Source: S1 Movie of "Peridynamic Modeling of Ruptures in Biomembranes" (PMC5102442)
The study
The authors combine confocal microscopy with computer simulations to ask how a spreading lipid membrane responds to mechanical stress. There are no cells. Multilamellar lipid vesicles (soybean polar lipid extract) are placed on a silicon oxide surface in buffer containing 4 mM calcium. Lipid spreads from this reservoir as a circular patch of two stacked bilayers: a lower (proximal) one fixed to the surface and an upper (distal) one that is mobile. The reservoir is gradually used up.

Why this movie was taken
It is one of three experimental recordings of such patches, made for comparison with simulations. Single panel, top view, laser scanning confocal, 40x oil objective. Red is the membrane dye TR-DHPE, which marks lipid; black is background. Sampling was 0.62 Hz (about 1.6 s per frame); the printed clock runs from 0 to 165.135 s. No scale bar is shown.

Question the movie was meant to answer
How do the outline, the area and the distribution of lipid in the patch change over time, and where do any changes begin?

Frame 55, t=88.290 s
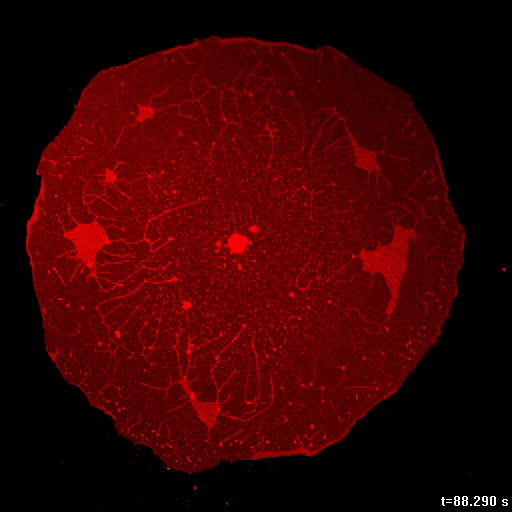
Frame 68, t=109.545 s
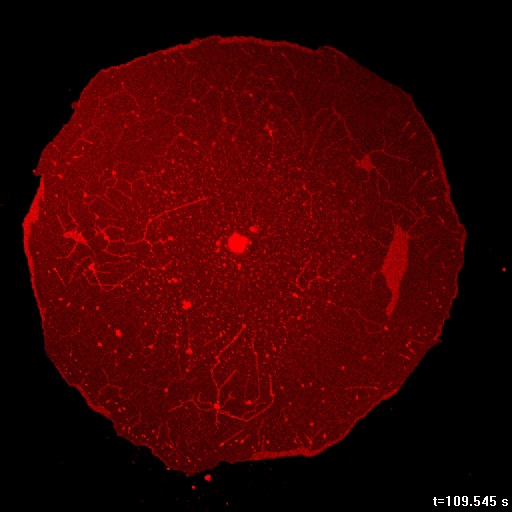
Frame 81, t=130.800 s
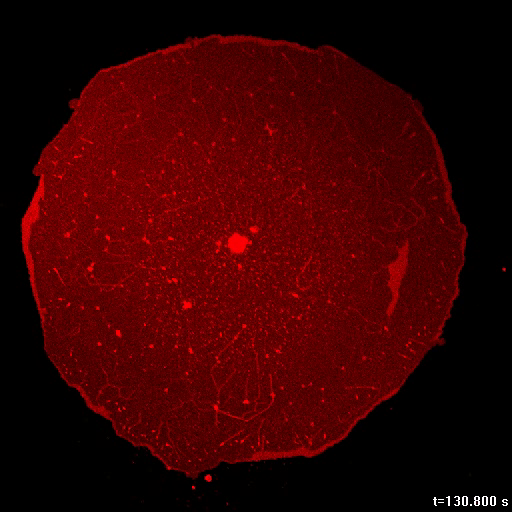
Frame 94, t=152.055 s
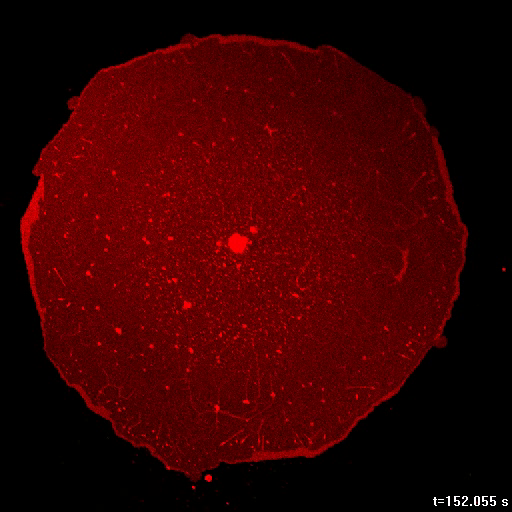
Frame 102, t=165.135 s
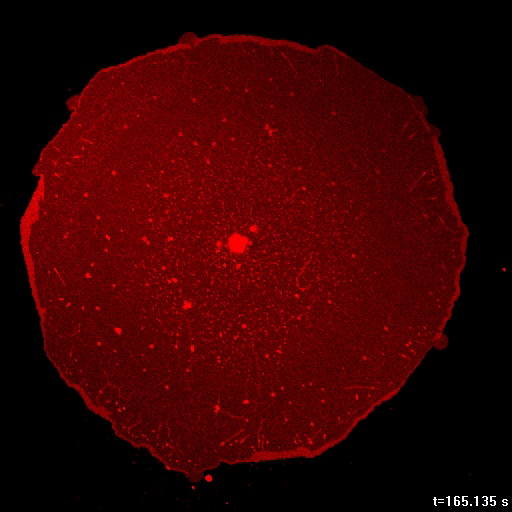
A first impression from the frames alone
Cut-off islands keep losing lipid while double bilayer regrows at the distant rim. Seen: islands separated from the rim by wide single bilayer shrink and vanish, while strips at the rim, nearly gone near 88 s, widen until the end. Neighbouring threads do not visibly swell. My earlier area budget matched about nine tenths of island loss to new strip plus patch growth for 88-109 s. Inference: lipid crosses through the lower bilayer, entering at contacts with the upper sheet. This is unexpected if the lower sheet is simply fixed to the surface, because it would have to act as a conduit under tension. Unresolved tubes remain possible.

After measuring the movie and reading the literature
Stranded lipid islands vanish as rim grows
In one torn two-layer lipid patch, all seven stranded islands of the upper layer shrank away while the patch kept growing at its distant rim; the lipid may have crossed through the lower layer, but its path was not seen.

The decisive tests, marking one island's lipid and measuring flow in the lower sheet, cannot be made on this recording. The available substitute came out flat: specks in the lower sheet do not drift outward. The route of the lipid is therefore unproven. What follows holds for one patch.

When the upper sheet tears, pieces are left stranded. All 7 islands detached at frame 52 shrink below the detection limit by frame 94, and the large ones stay as bright as two layers while they shrink. Meanwhile the patch outline advances on 107 of 120 rays and bright rim strips grow from 1615 to 5034 px. The observation is confirmed.

Between frames 53 and 89, islands and threads lose 5864 single-bilayer-equivalent pixels, and new area plus strips gain 5895. For 88-110 s the match is 93%, as the first reader estimated. Two things weaken this. After frame 89 the total drifts by about 800 px. And the measure is scaled to the lower sheet's own brightness, which falls 3.2%; this matches earlier bleaching, but uniform thinning of the same size would rival the island loss.

The reader's picture needs correcting. Most of the gain is newly covered surface. Threads lose lipid too. The strips do not creep back over bare lower bilayer: in 34 of 34 rays the outer edge advances, and in none does the inner edge move inward.

The lower sheet is the likeliest route. In 6 of 7 islands no path to the rim is brighter than 1.06 times background; the bottom island reaches 1.10. A synthetic thread raises the value in 7 of 7, but thin ones escape detection. Hidden tubes narrower than about 25 nm radius stay open, as does rim growth fed by a thinning lower sheet. I put the lower-sheet route at about 60%.

The full pattern does not repeat. In S3, 21 of 23 islands lose a little area, none of 23 vanishes in about 290 s, and near-rim double bilayer shrinks. S2 has no islands.

The paper states that lipid migrates to the edges, that spreading continues, and that bridging defects exist, but calls the lower sheet fixed and shows this patch only to 15 s after rupture onset; Fig 5 concerns S3 and simulations. The nearest other paper opened, a review of the same system, has pinned remnants wrapping into nanotubes. An earlier paper on flow through pores between stacked membranes, recalled but not reachable, may cover the mechanism. What is new is a counted, measured case, not a demonstrated mechanism.

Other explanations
1. Unresolved thin tubes link islands to the rim (about 25%). For: threads are common; tubes under about 25 nm radius are below detection; the bottom island's path is somewhat bright (1.05-1.10). Against: 6 of 7 islands show no path above 1.06; visible threads lose lipid; rim gain is in all twelve 30-degree sectors, also far from the last island.

2. Island lipid leaves into solution, or spreads into the lower sheet without reaching the rim, while rim growth is fed by the reservoir or by thinning of the lower sheet (about 13%). For: raw signal falls 3.2%, and the budget cannot see uniform thinning. Against: the fall matches earlier bleaching; centre excess does not fall (779 to 841).

3. Drift, focus, bleaching or threshold artefact (under 2%). Against: stable centroid, steady island contrast, opposite changes in islands and rim in the same frames.

4. Upper sheet re-spreading inward from the rim: rejected, 0 of 34 rays show the inner edge moving inward by 2 px or more.

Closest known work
Nearest opened besides the source: PMC8399221 (opened at passages), a review of the same system. Same: proximal bilayer immobilised, distal sheet ruptures, pinned distal remnants stay. Differs: there remnants wrap into nanotubes; here flat islands drain away. Left as new: the fate of all 7 islands, the partial budget, and strips built outward from a fixed inner edge.

PMC5102442 (opened, source): same recording; general outward migration, continued spreading and bridging defects; no treatment of late islands or strips.

PMC13365509 and PMC8219408, neither opened: surface-driven lipid transformation on micrometeorites; peptide-made fractal ruptures.

From memory, not tested: Gozen, Dommersnes, Orwar and Jesorka, Soft Matter 2012, on membrane flow through pores in stacked phospholipid membranes. It did not come up in my searches and may already report the mechanism.

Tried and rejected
- Inward regrowth of strips: 0 of 34 rays.
- Speck tracking as a flow reporter: the first run gave +1.39 px outward near the rim from blocks containing the advancing edge; with those excluded there is no outward drift, and small means are slightly inward (-0.22, SEM 0.12).
- Brightness gradient around islands: differences within about 3%, no consistent halo.
- First connection test with rotated control shapes: controls noisy (0.99-1.30, some starting on threads) and some island values lay inside or above the control middle, so it did not separate alone. Replaced by synthetic threads and extended to all 7 islands.
- Two scripts failed on library errors and were rewritten.

